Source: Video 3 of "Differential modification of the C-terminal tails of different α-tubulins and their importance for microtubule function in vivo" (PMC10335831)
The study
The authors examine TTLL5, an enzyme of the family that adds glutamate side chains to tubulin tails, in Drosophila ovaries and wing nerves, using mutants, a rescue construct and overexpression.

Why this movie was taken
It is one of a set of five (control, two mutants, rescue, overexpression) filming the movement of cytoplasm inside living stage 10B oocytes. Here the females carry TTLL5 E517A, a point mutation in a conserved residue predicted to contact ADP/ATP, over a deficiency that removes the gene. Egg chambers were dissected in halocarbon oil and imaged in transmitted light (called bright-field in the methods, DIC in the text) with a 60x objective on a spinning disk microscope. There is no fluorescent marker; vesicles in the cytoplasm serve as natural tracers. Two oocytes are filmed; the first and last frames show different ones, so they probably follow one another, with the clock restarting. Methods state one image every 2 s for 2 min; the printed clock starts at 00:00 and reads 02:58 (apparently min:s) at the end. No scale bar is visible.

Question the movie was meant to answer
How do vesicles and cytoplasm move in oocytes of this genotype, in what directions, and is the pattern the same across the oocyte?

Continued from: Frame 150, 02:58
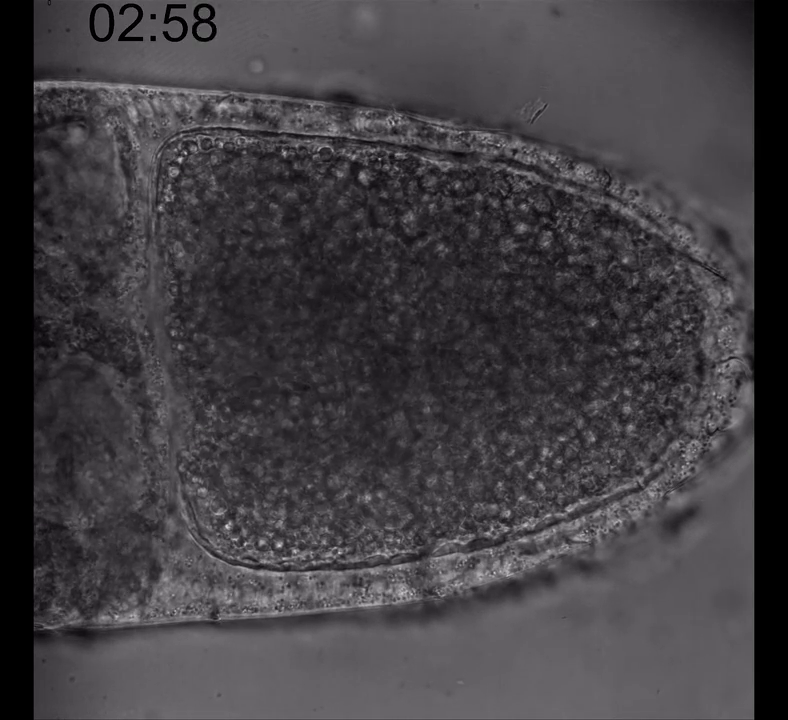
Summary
In other work on late oocytes, kinesin-1 drives cell-wide streaming by hauling cargo and sliding microtubules (PMC7112953). Both TTLL5 E517A/deficiency oocytes streamed, but slowly and only in the anterior half. In the first (00:00–01:58), one loop ran along the inside of the anterior face from the droplet side, posteriorly along the opposite side, back across before mid-length and anteriorly along the droplet side. In the second (clock restarted, 00:00–02:58), two counter-rotating eddies carried material along the face from both corners to its middle, posteriorly along the axis, and anteriorly along both sides. Both patterns kept their directions throughout. Posterior vesicles, the lateral cortical layer and vesicles touching the face stayed nearly fixed.

Both oocytes kept smooth outlines and intact follicular layers, and the second's nurse cells remained large. Kinesin-1 forces are probably present and locally aligned, but too weak, or too strongly resisted, to move the whole ooplasm.

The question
The movie answers it largely. Flow is directional and steady, but uneven: it circulates anteriorly and drops sharply near mid-length. If each oocyte is about 150 µm long, typical anterior speeds are about 25–35 nm/s in the first and 40–65 nm/s in the second (fastest near 50 and 100), against about 6 nm/s posteriorly. On the same assumption, the paper's two control oocytes move at medians near 140 and 65 nm/s (fastest near 230–280), with posterior flow above 100 nm/s. The rescued oocytes also stream posteriorly, one fast and one slowly, so lost TTLL5 activity is a plausible cause, especially of the still posterior. The best evidence is 00:00–01:54 in the first oocyte and 00:00–02:54 in the second; steps of 2–4 s show almost nothing by eye. Two oocytes per genotype, one focal plane, no scale bar and unmatched staging limit the comparison.

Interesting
1. The second oocyte's posterior vesicles kept their neighbours for three minutes while ooplasm half a cell away circulated. In wild type, an actin mesh starts to disappear from the oocyte centre during 10B as fast streaming begins (PMC2034408), so a mesh lingering posteriorly, or early staging, could confine the flow. Boundary: sure; cause: guess. Test: stage carefully, image actin, and ask whether mild actin depolymerization lets the eddies spread.

2. One oocyte showed a single loop, the other a pair of eddies. They may be different three-dimensional flows, or different sections through similar ones. Early flows are described as transient vortices smaller than the cell, before one vortex spans it (PMC7616086); these lasted for minutes, so they may be an arrested intermediate. Sure of the patterns, unsure of the meaning. Test: image flow in volumes from 10A to 11, with microtubules labelled, then inhibit kinesin-1.

3. The first oocyte's droplet cluster stayed together in an anterior corner beside the moving loop, and the second had none in view. It may be tethered, perhaps near the oocyte nucleus, or lie in the slow layer by the wall. Low confidence, since one oocyte shows it. Test: lipid and nuclear markers in volumes, across genotypes.

